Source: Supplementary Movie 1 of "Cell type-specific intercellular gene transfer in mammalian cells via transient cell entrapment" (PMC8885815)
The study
The authors grow two human cell lines together, MDA-MB-231 (metastatic breast cancer) and RPE1 (immortalised, non-transformed pigmented epithelium). They ask whether a fluorescent reporter gene can pass between them, and how the two cell types behave when in contact.

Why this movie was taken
It is live imaging of the mixed culture, to follow individual cells of the two lines. MDA-MB-231 cells stably express H2B-mCherry (red, a histone label marking chromatin in the nucleus). RPE1 cells stably express Venus-Parkin (shown green). The caption names only H2B-mCherry for the red cells; a related figure in the paper uses cells that also carry CAAX-mCherry, a membrane label, and it is unsure whether that label is present here. No drug or knockdown is mentioned. Single panel; the printed clock runs from 00:00 to 12:30, read as hours:minutes, in 26 frames, so about 30 min per frame. No scale is given.

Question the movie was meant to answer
How do the red MDA-MB-231 cells and the green RPE1 cells interact over time in coculture, if at all?

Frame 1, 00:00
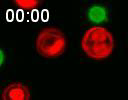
Two human cell types share this dish: metastatic MDA-MB-231 breast cancer cells, whose H2B-mCherry is built into nucleosomes and marks chromatin, and non-transformed RPE1 epithelial cells expressing Venus-Parkin. Parkin is a ubiquitin ligase that normally stays diffuse in the cytosol and gathers on mitochondria when they are damaged, so here Venus mainly serves to identify RPE1 cells and anything derived from them. Both lines are adherent and normally spread and crawl on a substrate. The experiment asks what they do on meeting: ignore each other, adhere, exchange material, fuse, or engulf one another.

At the start every cell wholly in view is round and unspread, probably because they were recently detached and seeded. The Venus-Parkin signal fills the RPE1 cell evenly, with no mitochondrial clusters. That cell lies beside a larger MDA-MB-231 cell, close enough to touch, but nothing shows exchange between them. The MDA-MB-231 cells also have an mCherry rim, which histone alone would not explain and which fits the membrane label CAAX-mCherry. In the central cell the bright, presumably nuclear signal sits to one side of a dark space, perhaps a vacuole. The RPE1 cell's neighbour has two bright lobes, which could be two nuclei, a lobed nucleus or a late division; one frame cannot decide.

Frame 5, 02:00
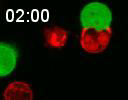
The RPE1 cell and its MDA-MB-231 neighbour have gone from lying side by side to adhering firmly, and the cancer cell now begins to cup its partner. They touch over a small patch at 01:00 and share a broad, nearly flat junction by 01:30; at 02:00 the RPE1 base bulges into the MDA-MB-231 cell, whose mCherry rim rises on both sides. This fits early engulfment: either actin-driven cupping by the cancer cell or entosis, in which the RPE1 cell pushes in. Strong adhesion alone could also do it. Venus-Parkin stays even and confined to the RPE1 cell, so there is no sign of fusion.

Both RPE1 cells look larger, probably because the focal plane now cuts nearer their middles. The central MDA-MB-231 cell has become irregular and faint-edged, perhaps starting to spread or bleb. The neighbour has stayed one cell for two hours, which argues against the late division suggested earlier.

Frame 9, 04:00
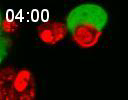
The RPE1 cell is now wrapping the MDA-MB-231 cell, so my earlier reading of the cancer cell cupping its partner looks wrong. An RPE1 lobe slides down one flank by 02:30. By 03:00 the cancer cell, now smaller and rounder in this plane, bulges into the RPE1 cell. Progress then slows: by 04:00 the RPE1 cell is broader and flanks it on both sides, while its far side stays exposed.

This fits early cell-in-cell invasion. In entosis elsewhere, the stiffer, more contractile cell pushes into a softer host; active RPE1 engulfment could look the same. The mCherry rim persists on the exposed side and Venus-Parkin stays out of the cancer cell, so nothing suggests fusion; the blurred junction is probably optical overlap.

The cancer cell's two lobes now appear as one rounded nuclear mass, favouring a single lobed nucleus, though rotation could hide a second. The central MDA-MB-231 cell, its nucleus now compact and distinct, has almost reached the RPE1 cell.

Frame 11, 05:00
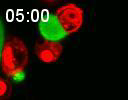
The RPE1 cell's wrap around its MDA-MB-231 partner has not been completed. At 04:30 it still caps the cancer cell, but by 05:00 the pair has turned and meets along a nearly straight junction, with no RPE1 lobes on the flanks. If this is the same partner, my cell-in-cell reading is weakened: the wrap either reversed or partly reflected viewing angle, and firm adhesion between loosely attached cells now explains more. The 30-minute gap leaves the partner's identity uncertain. The central MDA-MB-231 cell now also touches the RPE1 cell, without visible exchange.

A second kind of encounter has begun. Small, bright Venus-positive bodies, probably fragments or apoptotic remains of an RPE1 cell, appear beside another MDA-MB-231 cell at 04:30; by 05:00 one presses against it, with the signals overlapping at the border. This could be early uptake of RPE1 material, or simply overlap in depth. That cancer cell's elongated nucleus lies against one side of a large dark space, consistent with a vacuole, but the space holds no Venus signal.

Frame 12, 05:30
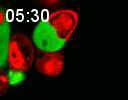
The MDA-MB-231 partner is again pushing into the RPE1 cell. The straight junction of 05:00 is now a notch in the RPE1 cell, with one RPE1 lobe extending along the cancer cell's flank. The contact therefore deforms back and forth, as expected if adhesion and cortical tension are in balance, though rotation could contribute. Entosis stays possible but is not established: the cancer cell's far side is still exposed and its mCherry rim is drawn out to a point at the lobe's edge, suggesting the membranes are firmly attached there. A small Venus-free spot stands out in the RPE1 cell. Fainter spots of this kind were already present at 02:30 and 03:30, so it need not be new; it may be a vacuole or a nucleolus, which Venus-Parkin leaves dark in other RPE1 cells of this study. It holds no mCherry, so it is not evidence of uptake.

The Venus-positive body by the vacuolated MDA-MB-231 cell looks larger and flattened against it, but the overlap has nearly gone, weakening my suggestion of early uptake. That cancer cell's vacuole-like space remains free of Venus, and its wedge-shaped nucleus contains dark patches, probably nucleoli.

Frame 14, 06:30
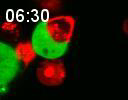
The MDA-MB-231 partner is now pushing steadily into the RPE1 cell, which revives the cell-in-cell reading. The notch of 05:30 becomes a rounded pocket by 06:00, and by 06:30 the RPE1 cell wraps somewhat less than half of the cancer cell's outline. That is no more than at 04:00, before the earlier wrap was lost, so entry is not yet assured. The cancer cell's exposed face has become angular and its mCherry rim there has thickened, probably because membrane is folding or crowding as the exposed surface shrinks. In entosis elsewhere, actomyosin gathers at this rear and drives the cell inward (PMC9102690), but actin is unlabelled here, so active RPE1 engulfment remains possible. Patchy mCherry signal, probably chromatin, lies toward the host beside a dark space that may be a vacuole. Venus stays outside the cancer cell, so fusion still looks unlikely.

The vacuolated MDA-MB-231 cell reaches this RPE1 cell by 06:00. If it is the same cell at 06:30, it is compact, tapered and wedged between two RPE1 cells, through squeezing, shrinkage or a different focal plane. The Venus-positive body has separated from it, further weakening my uptake suggestion.

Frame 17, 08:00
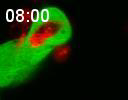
The RPE1 cell has now apparently taken in the MDA-MB-231 cell, making a cell-in-cell structure and leaving adhesion alone an unlikely explanation. The last half of the wrap takes about an hour. At 07:00 Venus-Parkin flanks roughly half of the cancer cell and its mCherry gathers in a thick outer cap; by 07:30 about four fifths is enclosed and only a small knob protrudes between RPE1 lips; by 08:00 Venus borders every visible part. A trailing knob pinched at the entry site fits entosis, where rear actomyosin contraction drives invasion, but host engulfment could also squeeze it. Enclosure is not proven: the printed clock hides about a quarter of the border, and an opening above or below this plane is possible. The cancer cell keeps a distinct, largely Venus-free interior, arguing against fusion with its host.

The second RPE1 cell, meanwhile, elongates and meets the host: a seam at 07:00 becomes a bright junction at 07:30, then nearly continuous Venus by 08:00. This could be tight adhesion, overlap or fusion; without a membrane marker the frames cannot decide. The internalised cell is now elongated, its bright mCherry end, probably nuclear, against that junction, so part of its Venus border may belong to the second RPE1 cell. The MDA-MB-231 cell formerly wedged there is reduced to a faint sliver, and the cancer cell touching the host's other side dims by 08:00, probably out of focus.

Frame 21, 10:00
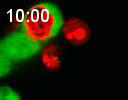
The internalised MDA-MB-231 cell has survived entry and rounded up inside its RPE1 host. At 08:30 it is less elongated but still pushes a bright lobe toward the second RPE1 cell; by 09:00 the lobe is gone, and by 09:30 it has an intact, large nucleus with dark nucleoli and a continuous mCherry rim next to a vacuole-like space. Its chromatin is neither condensed nor fragmented, so there is no sign yet of the lysosomal killing that often follows entosis elsewhere. The sharp boundary and Venus-free interior also argue against fusion with the host.

The host is stretched into a crescent, thick on one side and a thin shell elsewhere. By 10:00 Venus has dropped to about half along the border near the second RPE1 cell, which could mean a very thin host layer, a different focal plane, incomplete enclosure or the start of escape.

A cleft reopens between the two RPE1 cells by 09:30, so their apparent merging at 08:00 was probably adhesion or overlap. An MDA-MB-231 cell with a two-lobed nucleus lies against the host at 09:30 and 10:00. It is probably the neighbour in contact since about 05:00, which sank out of focus around 08:30, so this long contact has brought no uptake. A further cancer cell, only a haze overlapping Venus at 09:00, comes into focus beside the second RPE1 cell by 10:00 and contains no visible Venus.

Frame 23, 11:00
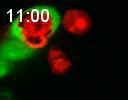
The internalised MDA-MB-231 cell now appears to be bulging back out of its RPE1 host, favouring incomplete enclosure or early escape among the options I left open at 10:00. By 10:30 the host flanks it on both sides, but the end facing the second RPE1 cell is bordered only by dim Venus. By 11:00 a rounded, mCherry-rimmed lobe containing a dark, vacuole-like space projects there, indented where the thin host lip ends. This opening lies roughly a quarter turn from where the trailing knob went in, so either the pair has rotated since or the cell is not leaving by the way it entered. The host rim may be squeezing the cell, or the cell may be pushing or blebbing through it. Release of live inner cells is known from entosis elsewhere, reported for 12-18% of inner cells in MCF7 and MCF10A cultures (PMC9102690), but a tilted pair could look similar, and most of the cell is still inside.

Its nuclear region remains large and unfragmented, so killing is not evident, and its Venus-free interior still argues against fusion. The neighbouring MDA-MB-231 cell's two nuclear lobes now look like one compact body, probably through rotation or focus; neither outside cancer cell shows uptake.

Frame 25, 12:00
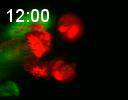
The MDA-MB-231 cell has apparently left its RPE1 host intact, which makes release the best reading of the bulge at 11:00. By 11:30 the cancer cell is round, with a continuous mCherry rim, and the host caps about half of it; by 12:00 host contact is down to about a quarter. Going from nearly full cover at 10:30 to this state takes about an hour and a half, a pace similar to the final steps of entry. Elastic recoil of the stretched host, or contraction behind the cell, could drive expulsion. Both RPE1 cells blur and dim from 11:30 while the cancer cell stays sharp, so a shifting focal plane or tilting of the pair could exaggerate the exit.

By 12:00 what is probably the same cell has a bright, wedge-shaped nuclear mass and no visible Venus, so it shows no sign of having fused or taken up Parkin. Small mCherry-rimmed bits lie between it and the host at 11:30, and patches over the host at 12:00: possibly membrane left behind or a trailing tether, though overlap is possible.

The neighbouring cancer cell's nucleus is two-lobed again, supporting rotation as the cause of its apparent changes. Another mCherry-positive body appears below with small rings at its edge, either a cell moving into focus or one that is blebbing; no mitotic stage suggests division.

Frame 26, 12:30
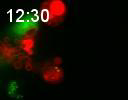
The released MDA-MB-231 cell is staying outside its RPE1 host but may not be faring well. What is probably the same cell now shows a smaller, compact bright nuclear mass, with a dim mCherry-positive part still touching the host. This could mean shrinkage or only a changed focal plane. The plane has clearly shifted for its neighbours: the second RPE1 cell's Venus has almost gone and an mCherry haze lies in its place, more likely another cancer cell over or under it than a change of label.

Small mCherry-rimmed rings lie below the released cell, about where another mCherry-positive body was at 12:00. They are probably blebs or membrane vesicles, perhaps from a cell breaking up. The small Venus-positive body near the second RPE1 cell, far smaller than the host and perhaps a remnant of an RPE1 cell, has turned from a dim hollow sphere into speckles with loose specks nearby, suggesting fragmentation; Parkin gathering on damaged mitochondria is less likely to explain the loose specks.

The remaining lower cancer cell carries a small bud and two tiny spots bright in both channels. These could be captured RPE1 material, but MDA-MB-231 cells away from any RPE1 cell in this study's companion recording hold similar multi-channel spots, which favours autofluorescence or attached debris. The movie therefore ends with apparent entry and release, but no clear fusion or Venus transfer.

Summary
MDA-MB-231 cells, marked by H2B-mCherry and an mCherry rim that probably reports a membrane label, adhere to Venus-Parkin RPE1 cells, and one pair apparently forms a transient cell-in-cell structure. The cells start round and unspread (00:00), so adhesion and cortical tension probably dominate over crawling. One pair goes from side-by-side contact to a broad junction by 01:30, then to a wrap of nearly half the cancer cell by 04:00 that is gone by 05:00. From 05:30 the cancer cell, probably the same one, sinks into the RPE1 cell. About half of its outline is covered at 07:00, four fifths at 07:30, when only an mCherry-bright knob protrudes, and all that can be seen at 08:00. It rounds up inside with an intact nucleus (09:30), while the host thins. A lobe bulges out by 11:00, about half of the cell is out by 11:30, and it lies almost wholly outside by 12:00. The hazy final frames leave its health uncertain. The sequence fits an entosis-like entry followed by release, but RPE1 engulfment or incomplete enclosure remains possible.

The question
The movie answers the question partly. The two cell types do interact: they adhere (01:30), and an MDA-MB-231 cell apparently enters an RPE1 cell (05:30 to 08:00), stays about two and a half hours and comes out (11:00 to 12:00). Its distinct border and largely Venus-free interior argue against fusion with the host. Another cancer cell lies against the same host for hours without visible uptake, so contact alone is not enough. The movie does not show who drives entry, whether enclosure was complete in depth, or whether the reporter gene passes between cells. Venus reports protein, and no clear transfer appears; the spots bright in both channels at 12:30 resemble those seen in cancer cells away from RPE1 cells in the companion recording. There, too, a cancer cell becomes overlaid or surrounded by an RPE1 cell and later lies beside it intact, so this pair is not unique, but the movie gives no frequency.

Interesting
First, the cancer cell goes in and comes out with a nucleus that stays whole at least until release. Entosis is usually described between like cells, and passage of a live cell through an unlike host has been called emperipolesis; MDA-MB-231 cells lack E-cadherin, and adding it induces entosis in them (PMC10907354). Another adhesion system may therefore hold this pair together. I am fairly sure of the passage in this plane, unsure of the mechanism. Three-dimensional imaging every minute with a host membrane label, and blocking cadherins in each line, would test this.

Second, the exposed mCherry rim thickens and pinches during entry (06:30 to 07:30). This could mark contraction at the inner cell's rear, as in entosis, or squeezing by the host. The exit opening lies about a quarter turn from that knob, so the pair rotated or a different opening formed. Uncovering takes about as long as the final covering, roughly an hour and a half each, so timing alone does not single out recoil as the cause. I am fairly sure of the rim change, unsure of the driver. Inhibiting contractility or engulfment in one line at a time, with actin and myosin reporters, would separate them.

Third, mCherry-rimmed bits near the host from 11:30, then rings at 12:30, suggest that contact or release may shed membrane or exchange fragments. My confidence is low, because blebs, a dying cell, debris and a shifting focal plane fit too. Sorting separated cells, then testing for persistent Venus protein and Venus DNA, would distinguish carried debris from gene transfer.

